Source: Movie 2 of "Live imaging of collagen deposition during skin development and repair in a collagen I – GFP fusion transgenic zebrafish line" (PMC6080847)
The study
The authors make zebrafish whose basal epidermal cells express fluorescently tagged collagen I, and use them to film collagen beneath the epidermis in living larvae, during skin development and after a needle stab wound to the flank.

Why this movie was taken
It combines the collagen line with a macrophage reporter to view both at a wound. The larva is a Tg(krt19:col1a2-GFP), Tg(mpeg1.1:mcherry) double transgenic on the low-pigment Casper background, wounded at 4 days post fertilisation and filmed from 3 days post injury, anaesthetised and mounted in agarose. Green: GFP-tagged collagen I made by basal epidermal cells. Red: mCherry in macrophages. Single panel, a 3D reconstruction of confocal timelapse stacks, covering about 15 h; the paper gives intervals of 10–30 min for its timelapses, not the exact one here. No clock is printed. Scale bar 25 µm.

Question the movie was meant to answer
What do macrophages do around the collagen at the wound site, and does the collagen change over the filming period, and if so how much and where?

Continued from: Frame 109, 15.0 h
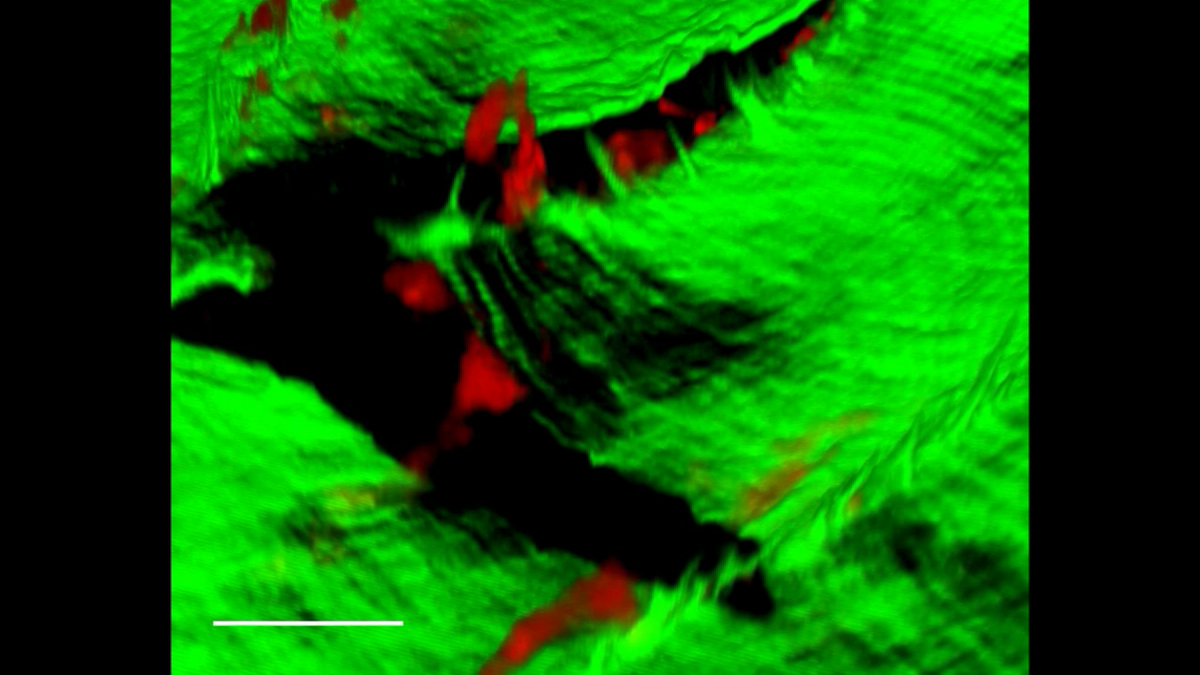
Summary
Larval skin rests on a collagen I sheet secreted by basal epidermal cells, and macrophages patrol that sheet where it is torn. Three days after the stab, the two work on different timescales. Macrophages change shape and position between recorded steps, which are roughly half an hour apart. One leaves the open gap for the frayed bundles by 1.2 h, probably the same cell, and stays there for hours, sending processes into the gap around 3.2 h and from 4.2 to 5 h. Others gather around the dense collagen knot from 6.7 to 9.0 h, then mostly disperse by about 13 h. From 13.2 h, cells lie between the margins, stretch along frayed strands and span the slit.

The collagen keeps its overall architecture: the same gap, main bundles and two remote cross-slit strands are present at 0 and 15 h. The matrix drifts by several micrometres, largely together. The exception is beside the knot, where two fibres that bridged the slit at 0 h fall 3–5 µm short of the far sheet by 7.8 h, and the slit opens from roughly 4–5 to 8–9 µm. Between the remote strands its width stays near 8 µm, so the opening is local, although tilt may contribute.

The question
The movie answers partly. It shows clearly that macrophages probe, squeeze among and leave the torn collagen repeatedly (1.2, 4.2, 8.3 and 14.3 h). The collagen changes little and locally: the knot's link to the far sheet is drawn thin by 5.4 h, the bridging fibres lose visible contact between 6.7 and 7.8 h, and the knot shifts, flattens and parts from its neighbour between 13.2 and 14.3 h. The gap does not measurably close: the largest circle that fits inside it is 25, 24 and 22 µm across at 0, 8.3 and 15 h, a change within that expected from tilt and from the knot's intrusion. Macrophages lie in or beside the knot at each of these changes, but they are also there when nothing changes, so the movie does not show that they cause them. Drift, tilt and overlap in the 3D reconstruction obscure small losses, mixed signal does not prove collagen uptake, and there is no macrophage-depleted comparison.

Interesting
First, macrophages sit and stretch in the collagen-free gap (0, 11.9, 13.2 and 15 h), so it probably contains unlabelled cells or matrix. Resealed epidermis is the leading candidate: in the paper's companion movie of a younger wound, epidermal cell membranes pack the collagen gap while the gap itself stays open. I am fairly confident of a foothold but not of its identity. Membrane, laminin and fibronectin labelling could reveal it.

Second, a macrophage is wedged between the knot and its neighbour at 6.7 h, just before the bridging fibres lose contact, and another threads the same space at 13.8 h as the two pieces part. They might push or pull weakened collagen apart, but I am unsure: tissue recoil or tilt could do it too, and the knot's fibre almost touches the far sheet again at 13.2 h. Faster imaging with an independent tissue marker, with and without macrophages, would separate these, and laser-cutting the bundles would test tension.

Third, a comb-like row of short fibres runs along the boundary beyond the gap's narrow end and persists throughout. It could be a partly mended seam, a frayed edge under tension or a normal attachment at a muscle-segment boundary. Similar rows lie along oblique lines away from the gap in the companion movie, which makes a segment boundary likelier, but that fish is wounded too. Imaging unwounded larvae with segment-boundary markers, and photoconvertible collagen to date the fibres, would help.

